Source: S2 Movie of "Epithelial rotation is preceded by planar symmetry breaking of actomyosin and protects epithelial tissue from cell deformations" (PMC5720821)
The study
The follicle epithelium, a single cell layer around the germline cells of the fly egg chamber, rotates along the surrounding basement membrane. The authors use high-speed confocal imaging of cultured egg chambers to ask how non-muscle myosin II behaves at the basal surface of this epithelium, and whether the atypical cadherin Fat2 influences it.

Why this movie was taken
It is the control example for slow rotation (stage 4), one of a set covering rotation initiation, slow rotation, fast rotation and static fat2 mutants. Green is MRLC::GFP, the tagged myosin II regulatory light chain, expressed in a null sqh mutant so that no untagged protein competes. Red is a membrane stain (CellMask Deep Red) marking cell outlines. Single panel, basal surface of the follicle cells, anterior on the left. One frame every 6 s; the printed clock (min:s) runs from 00:00 to 02:54. Scale bar 5 µm.

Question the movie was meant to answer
How is the myosin II signal distributed at the basal surface of these cells, does it move, and if so how fast and in which directions relative to the anterior-posterior axis and to the tissue's rotation?

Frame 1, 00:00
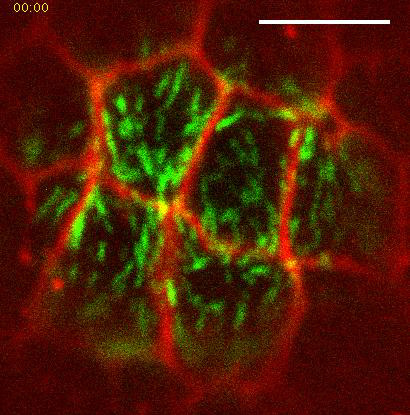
The follicle cells form a monolayer whose apical sides face the germline and whose basal sides crawl on the surrounding basement membrane, carrying the whole egg chamber around its anterior-posterior (AP) axis. From other work, this migration relies on basal actin bundles aligned across the AP axis, integrin adhesions and leading-edge protrusions, with Fat2 needed for planar alignment and rotation. Myosin II, assembled into bipolar filaments, pulls on actin when its regulatory light chain is phosphorylated. MRLC::GFP, the only light chain here, reports where myosin II accumulates, though not directly whether it is active. The experiment asks whether this basal pool moves, and whether its movement is polarised relative to rotation.

At this moment the basal myosin II is organised into discrete clusters, many of them rods about 0.5–1.5 µm long, rather than a uniform cortical sheet. Most rods lie roughly across the AP axis, some tilted by tens of degrees, so they are probably loaded along basal actin bundles, which are not labelled. They occupy the cell interior and also line some membranes and vertices, unevenly between neighbours. The weak signal in peripheral cells probably reflects tissue curvature lifting their basal surface out of focus. One frame cannot reveal motion or rotation direction.

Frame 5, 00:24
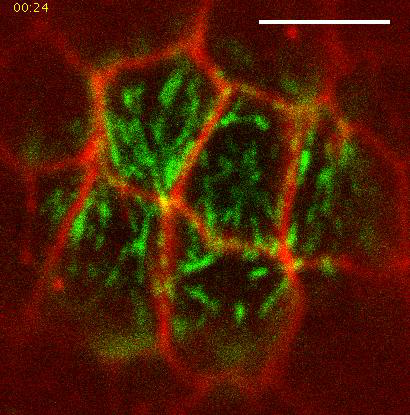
The follicle cells remodel their basal myosin II within seconds, while their outlines shift by only about 0.1 µm, most of them across the AP axis from the lower cell toward the upper anterior cell, too little yet to call rotation. Some clusters move, while others reshape or are lost. In the posterior cell, two MRLC::GFP rods beside the lateral membrane slide the opposite way, across the AP axis. The lower rod moves about 0.5 µm in 24 s, roughly 1-1.5 µm/min, without changing much in size, so tissue displacement cannot explain it. The brighter upper rod advances its front by a similar distance, but part of its apparent shift comes from its rear fading. Myosin may be walking on actin, or moving with flowing actin; growth at one end and loss at the other contributes at least in the upper rod.

Elsewhere, myosin beside the central vertex consolidates into a compact patch, two neighbouring rods become one broader patch, and a bright membrane-associated rod fades, consistent with filament assembly, clustering and turnover. Other rods, including one along a lateral membrane, stay nearly in place, and some now lie obliquely or along the AP axis. Motion is therefore heterogeneous, and two rods cannot establish a directional bias.

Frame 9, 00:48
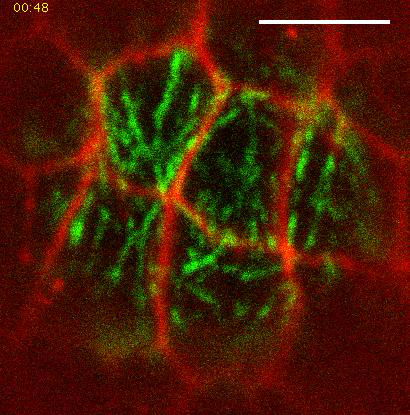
Over this interval the follicle cells gather much of their basal myosin II into longer, straighter strings, mostly across the AP axis. In the upper anterior cell, a short, thick rod joins a separate cluster on its lower side by 00:36 and extends its other end to the cell's upper boundary, making a string of nearly 3 µm. In the anterior cell below, scattered clusters become an oblique string running from near the central vertex. The likely process is myosin filaments aligning end to end along actin bundles, with joining seen in the first string; new assembly and sliding into line may add to it.

The distribution keeps turning over. In the central cell, one rod of the arc fades while a separate patch gathers at the nearby membrane. Both are present together at 00:36, which favours local loss and assembly over one rod moving.

In the posterior cell, the upper of the two rods that slid earlier now barely advances, while the lower one reverses and moves about 0.5 µm back, again across the AP axis. Myosin in one place can therefore travel both ways within a minute, as it could on actin of mixed polarity or in a contracting and relaxing network. The cell outlines advance about 0.15 µm more toward the upper anterior cell's side, too slowly to carry the rod back.

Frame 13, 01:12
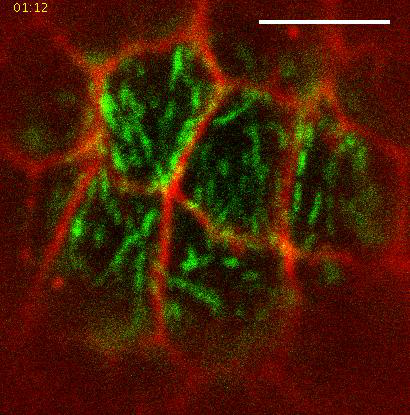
The follicle cells now dismantle some of the long myosin strings they had just assembled, while building others. In the upper anterior cell, the nearly 3 µm string breaks within 6-12 s. Its membrane-proximal end persists as a shorter rod while the rest thins into separate clusters, and MRLC::GFP concentrates along that cell's anterior membrane by 01:06. The strings are therefore probably temporary alignments of filament clusters, which can disperse by disassembly, sliding or local loss.

In the cell below the central one, a short rod grows into an oblique string about 2 µm long, so strings do not form only across the AP axis.

In the posterior cell, the signal beside the lateral membrane shifts roughly 1 µm across the AP axis in 24 s, in the direction the cells advance, but this is mostly not one rod sliding. At 00:54 a separate cluster appears ahead of the rod, by 01:00 the two have merged, and by 01:06 the rear part is gone. Addition ahead and loss behind can thus mimic fast transport. The neighbouring string loses its upper part and keeps its lower part, so turnover works in both senses. Cell outlines advance only about 0.2 µm across the AP axis, so slow rotation cannot account for the rearrangement, and no directional bias in the myosin is established yet.

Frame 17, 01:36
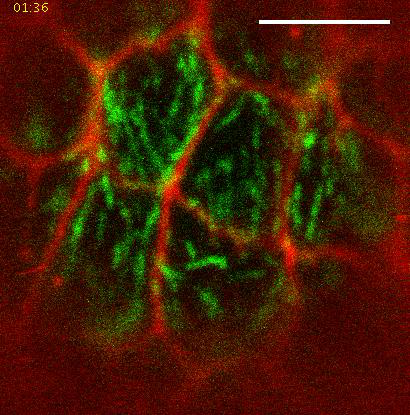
The follicle cells keep splicing and severing basal myosin strings, and some cells do both at once. In the cell below the central vertex, two separate clusters join within about 12 s into a 1.5 µm string nearly parallel to the AP axis. The oblique string beside it loses its middle, leaving a membrane-side piece and an interior piece. Filament clusters probably link along crossing actin bundles and part when the links turn over, though contraction could also pull them apart.

In the posterior cell, rods along the lateral membrane form an almost continuous string of roughly 3 µm by 01:30, then separate within 6 s into a compact patch and a rod. The neighbouring rod lengthens from about 1.2 to 2 µm. Its lower end advances about 0.5 µm, but its upper end also extends the other way, suggesting added filaments more than one-way sliding.

In the upper anterior cell, thin strands now converge toward the central vertex. Cell outlines stay almost still, so this turnover needs little tissue movement; no net direction is evident.

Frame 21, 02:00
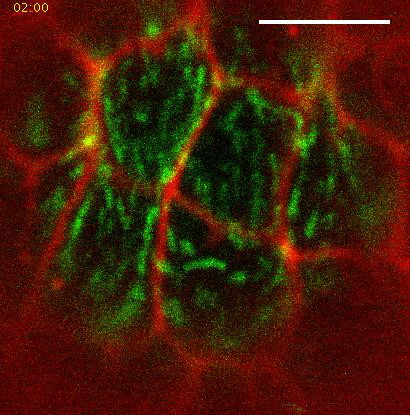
The follicle cells now lose basal myosin from their interiors faster than from their margins, so strings beside the membranes stand out. In the upper anterior cell, interior MRLC::GFP falls by about 30% in 24 s but only about 10% near the membrane; in the central cell the interior falls by about a fifth while the margin holds. Margins are thus enriched mainly by interior loss, and no net transfer from interior to membrane is seen.

In the upper anterior cell, the broad patch along the anterior membrane resolves by 01:48 into strands running across the AP axis, then thins to one narrow membrane-hugging line. The interior strands converging on the central vertex fade, while MRLC::GFP persists along the posterior membrane. The anterior line seems to gain almost 2 µm within 6 s, but fainter clusters already lay below the patch, and mainly the gap between them fills, so linkage or local assembly explains it better than sliding.

The anterior cell below joins two rods into a string about 2.4 µm long, and the central cell's diffuse patch gives way to fine, roughly parallel strands. By contrast, the AP-parallel string below the central vertex barely changes, so lifetimes differ.

In the posterior cell, the interior rod loses its upper half while its lower end stays put. This supports unequal turnover over steady one-way sliding; myosin shows no tissue-wide direction here.

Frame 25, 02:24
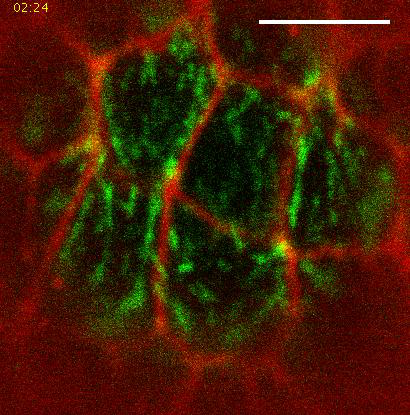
The follicle cells now brighten basal myosin II at several vertices, while interior strings disperse and leave the margins relatively enriched. Below the central vertex, the AP-parallel string that seemed stable breaks within 6 s. By 02:12 its place holds separated oblique pieces, and by 02:24 mainly a compact patch remains on its anterior side. Persistence followed by abrupt failure suggests that the links between filament clusters gave way, though pulling or disassembly would also fit.

MRLC::GFP nearly doubles at the lower posterior vertex, where the central, lower and posterior cells meet. The upper posterior vertex gains a patch at 02:18, and the central vertex brightens more modestly, perhaps because clusters are captured or assembled where junctional actin converges. The central cell's fine strands largely fade.

In the posterior cell, the lower membrane-side rod lengthens at both ends by 02:06, and the gap to the upper cluster then partly fills, giving a string of about 3.5 µm across the AP axis with a weaker middle. Its lower end gains only about 0.3-0.4 µm, so linkage and filament addition explain this better than one-way sliding. The interior rod disappears as this begins. Cell outlines advance only about 0.1 µm more across the AP axis, leaving the directional bias of the myosin unresolved.

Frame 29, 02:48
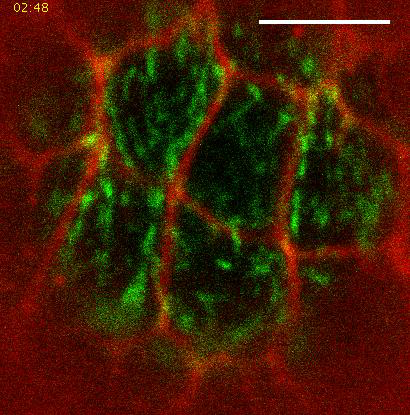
The follicle cells lose much of the vertex-associated myosin they had just gathered, so those accumulations were temporary stores rather than lasting anchors. At the vertex between the central, lower and posterior cells, the bright patch connects by 02:30 to an oblique string about 1.3 µm long reaching into the lower cell. The string detaches by 02:36, then disperses, and the vertex patch has lost about two thirds of its signal by 02:48. The central and upper posterior vertices dim by about a quarter, while the upper anterior cell rebuilds fine, curved strands, mostly across the AP axis.

In the posterior cell, the weak middle of the 3.5 µm string gives way between 02:42 and 02:48. Its lower end has moved only about 0.3 µm, so failed links or local disassembly explain the gap better than wholesale sliding. The anterior cell below likewise splits its membrane-side string, while a wedge of MRLC::GFP brightens farther along it. In the lower cell, MRLC::GFP rises along the curved margin on its trailing side, though this edge slopes out of focus and tilt could contribute.

Cell outlines shift only 0.1-0.2 µm, mostly along the AP axis and partly together with spots outside the epithelium, so this is probably sample drift. The advance across the AP axis has nearly stopped, so rotation explains none of the remodelling.

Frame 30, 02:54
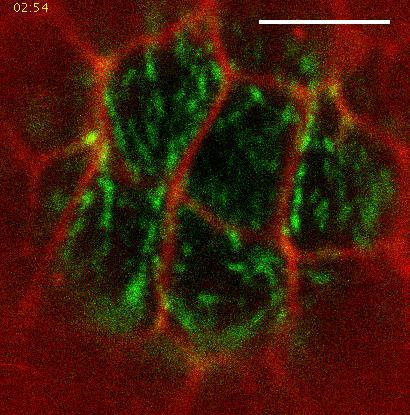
The follicle cells are still breaking and rejoining basal myosin strings as the movie ends, now within one 6 s frame. In the posterior cell, the gap that had just opened in the membrane-side string closes, leaving about 2.5 µm of nearly continuous MRLC::GFP, while a new gap separates it from the cluster above. The lower end moves only about 0.1-0.2 µm upward, so linkage or local filament addition probably repaired the gap, perhaps along an actin bundle that outlasted the myosin break. In the anterior cell below, two interior clusters likewise join across the AP axis into a string about 1.8 µm long.

The upper anterior cell does the reverse: its strand beside the posterior membrane splits into separate rods, while the lower cell extends strings along its curved margin.

Outlines barely move in these 6 s, so these changes occur within cells. Overall, basal myosin is biased across the AP axis, with intermittent motion and rapid turnover. Since 00:00 the cells have advanced about 0.6 µm across the axis, so the rotation direction is visible. Relative to the cells, the faster myosin displacements run mostly across the axis but split almost evenly with and against that advance.

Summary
The follicle epithelium crawls along the basement membrane, carrying the egg chamber around its AP axis. At its basal surface, MRLC::GFP-labelled myosin II forms discrete clusters, probably on unlabelled actin bundles. At 00:00 these are mostly rods up to about 1.5 µm long, biased across the AP axis. They link into strings of up to 3 µm by 00:48, then break within 6-12 s by 01:12. Cells splice and sever strings at 01:36, lose interior myosin faster than marginal myosin by 02:00, brighten vertices by 02:24, lose much of that vertex pool by 02:48, and rejoin one string within 6 s at 02:54. In-focus MRLC::GFP falls by about a third overall, probably largely by bleaching, so slow dimming alone is not myosin loss.

Most vertices advance about 0.4-0.9 µm across the AP axis, toward the upper anterior cell's side, while spots outside the epithelium move far less in that direction. This is probably slow rotation, at about 0.3 µm/min until 01:36 and 0.1 µm/min after. Myosin reorganises much faster than the cells advance, so linkage, assembly and disassembly, with some sliding, probably maintain a changeable contractile network.

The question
The movie answers much of this. Myosin lies in discrete rods and strings in the cell interior and beside membranes, mostly across the AP axis (00:00, 00:48), with oblique or AP-parallel exceptions in the lower cell (01:36). It also moves. The clearest case is a posterior-cell rod that slid about 0.5 µm against the advance (00:00-00:24), then back (00:24-00:48), at 1-1.5 µm/min. A larger shift at 00:48-01:12 was mostly a new cluster merging ahead while the rear was lost. Measured across the field relative to the cells, typical displacements are about 0.5 µm/min and the fastest tenth exceed 1.1 µm/min. Of those above 0.7 µm/min, more than 80% run across the AP axis. They split almost evenly with and against rotation. In the first minute about two thirds ran against it, in the last minute fewer than half, so no lasting preference is established in this one field. At stage 7 the authors report a preference against rotation that only angular quantification revealed.

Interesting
1. Strings reform along nearly the same line after breaking (posterior cell, 02:24-02:54). An actin bundle may outlast its myosin and guide repair. Moderately sure of the pattern, unsure of the cause. Test: image F-actin with MRLC::GFP at 1-2 s intervals.

2. Neighbouring cells differ: the lower cell carries AP-parallel and oblique strings while others align across the axis (01:36), and fewer than half of its faster displacements run across the axis. Local cell shape or incomplete actin alignment could set orientation. Sure of the difference here, unsure it is general. Test: correlate myosin angle with actin angle and cell shape across many cells.

3. The boundary between the two anterior cells loses most of its membrane contrast by 02:24-02:54, more than the other boundaries. It is the front edge of the cell behind, given the direction of advance, so a leading-edge protrusion may be spreading beneath the neighbour; a change of focus could also explain it. Low confidence. Test: take z-stacks with mosaic membrane labels and a protrusion marker.

